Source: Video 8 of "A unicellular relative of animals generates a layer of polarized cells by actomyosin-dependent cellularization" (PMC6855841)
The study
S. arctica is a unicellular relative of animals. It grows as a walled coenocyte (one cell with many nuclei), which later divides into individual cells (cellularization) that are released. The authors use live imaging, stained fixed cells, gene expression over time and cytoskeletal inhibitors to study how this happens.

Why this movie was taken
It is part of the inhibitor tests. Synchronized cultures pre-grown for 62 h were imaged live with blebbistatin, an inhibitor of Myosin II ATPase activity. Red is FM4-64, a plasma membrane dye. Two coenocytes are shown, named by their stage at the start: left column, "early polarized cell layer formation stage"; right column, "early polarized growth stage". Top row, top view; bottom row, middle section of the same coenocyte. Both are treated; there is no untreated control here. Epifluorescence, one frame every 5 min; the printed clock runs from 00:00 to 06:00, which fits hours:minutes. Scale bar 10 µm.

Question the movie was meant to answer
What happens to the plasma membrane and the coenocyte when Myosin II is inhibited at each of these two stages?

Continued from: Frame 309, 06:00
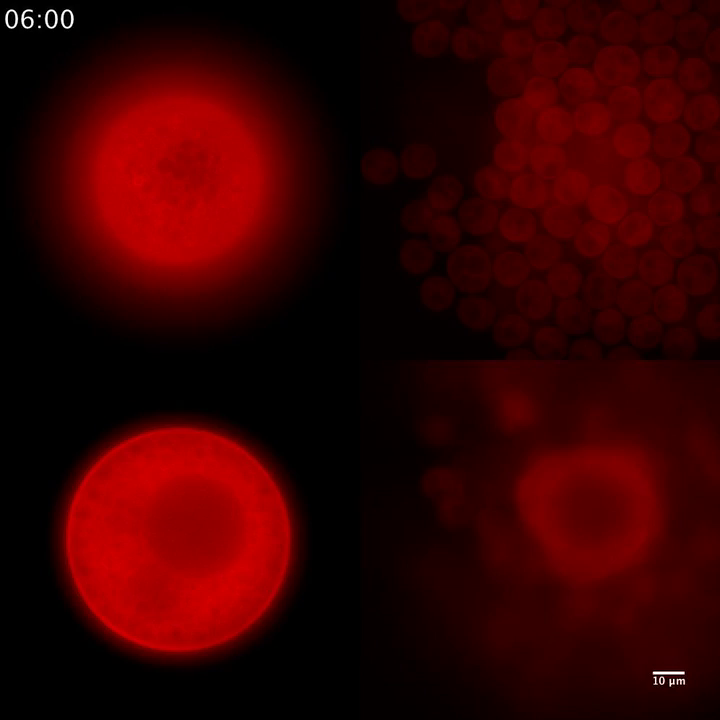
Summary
A *S. arctica* coenocyte cellularizes when its plasma membrane folds inward between cortical nuclei, with actin at the furrow front, until furrows meet at the centre. The layer then abruptly separates into cells ("Flip"), which are released later (PMC13710129).

Under blebbistatin, the earlier-stage coenocyte lost its shallow folds, nearly all by 00:20 and completely by 00:40. It never re-formed them. It remained one compartment with a smooth membrane rim, expanded from about 65 to 70 µm, mostly between 02:05 and 04:20, and showed a clearer FM4-64-poor central zone, probably a vacuole. Dye-excluding spots, probably cortical nuclei, appeared beneath the rim without membrane growing between them. Loss of cortical tension probably let the folds flatten, although myosin activity was not measured.

The later-stage coenocyte kept its honeycomb and widened from about 60 to 66 µm by 01:40, while its compartments became clearer around a dim core that stayed about 28 µm wide. Between 01:40 and 01:45 its layer broke open, probably through wall rupture. By 02:00 dozens of round cells had scattered, and they stayed separate to 06:00. A dim-centred body just over 40 µm wide persisted among them, rounding slightly, still unidentified.

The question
The movie answers this partly. When blebbistatin acts at early layer formation, the membrane folds retract and the coenocyte stays undivided (00:00 versus 00:40, 01:40 and 06:00). When it acts at early polarized growth, partitions persist and membrane-bound cells are released (00:00, 01:40, 01:45, 02:05). Myosin II therefore appears necessary to hold and deepen early furrows, but less necessary once a layer exists. The study's other movies support the first part: an untreated coenocyte goes from first furrows to Flip in under 40 minutes, and a coenocyte given blebbistatin earlier, at 54 h, stays undivided for 15 h while its DMSO control divides. Other work likewise reports that inhibiting Myosin II abolishes invagination (PMC13710129). The second part is weaker. There is one coenocyte per stage and no matched control at 62 h, and the later coenocyte's closure may have been stalled or already complete. Blebbistatin also loses activity and becomes toxic under light below 500 nm (PMC4886532), so potency and phototoxicity during imaging are unknown. Whether release was normal or premature remains open.

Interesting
1. Expansion continues without partitioning. The undivided coenocyte gained roughly 25% in volume if spherical, so growth or water uptake may be independent of furrowing. The expansion is clear; its cause is not. Osmotic shifts, a vacuole dye and nuclear counts could separate growth from swelling.

2. Release is abrupt and follows expansion, as it does without the drug. The later-stage coenocyte widened by about 10% in 100 minutes before opening within 5 minutes; an untreated coenocyte in the study widened by about 6% in the 3 hours after Flip and opened as suddenly. Pressure bursting the wall would explain both, with moderate confidence. Blebbistatin might shorten the wait. Wall staining with faster imaging, in treated and untreated cultures under different osmolarities, would test this.

3. Released cells vary in size, from about 9 to 14 µm at 02:05 and 06:00, and a large central body is left behind. Both could reflect partitions that were missing or failed to close around the core. The size range is clear, but this interpretation is speculative, since the original polygons also varied and untreated cells vary too (PMC13710129). Counting stained nuclei per released cell and in the central body, with and without blebbistatin, and tracing each cell back to its polygon would test it.

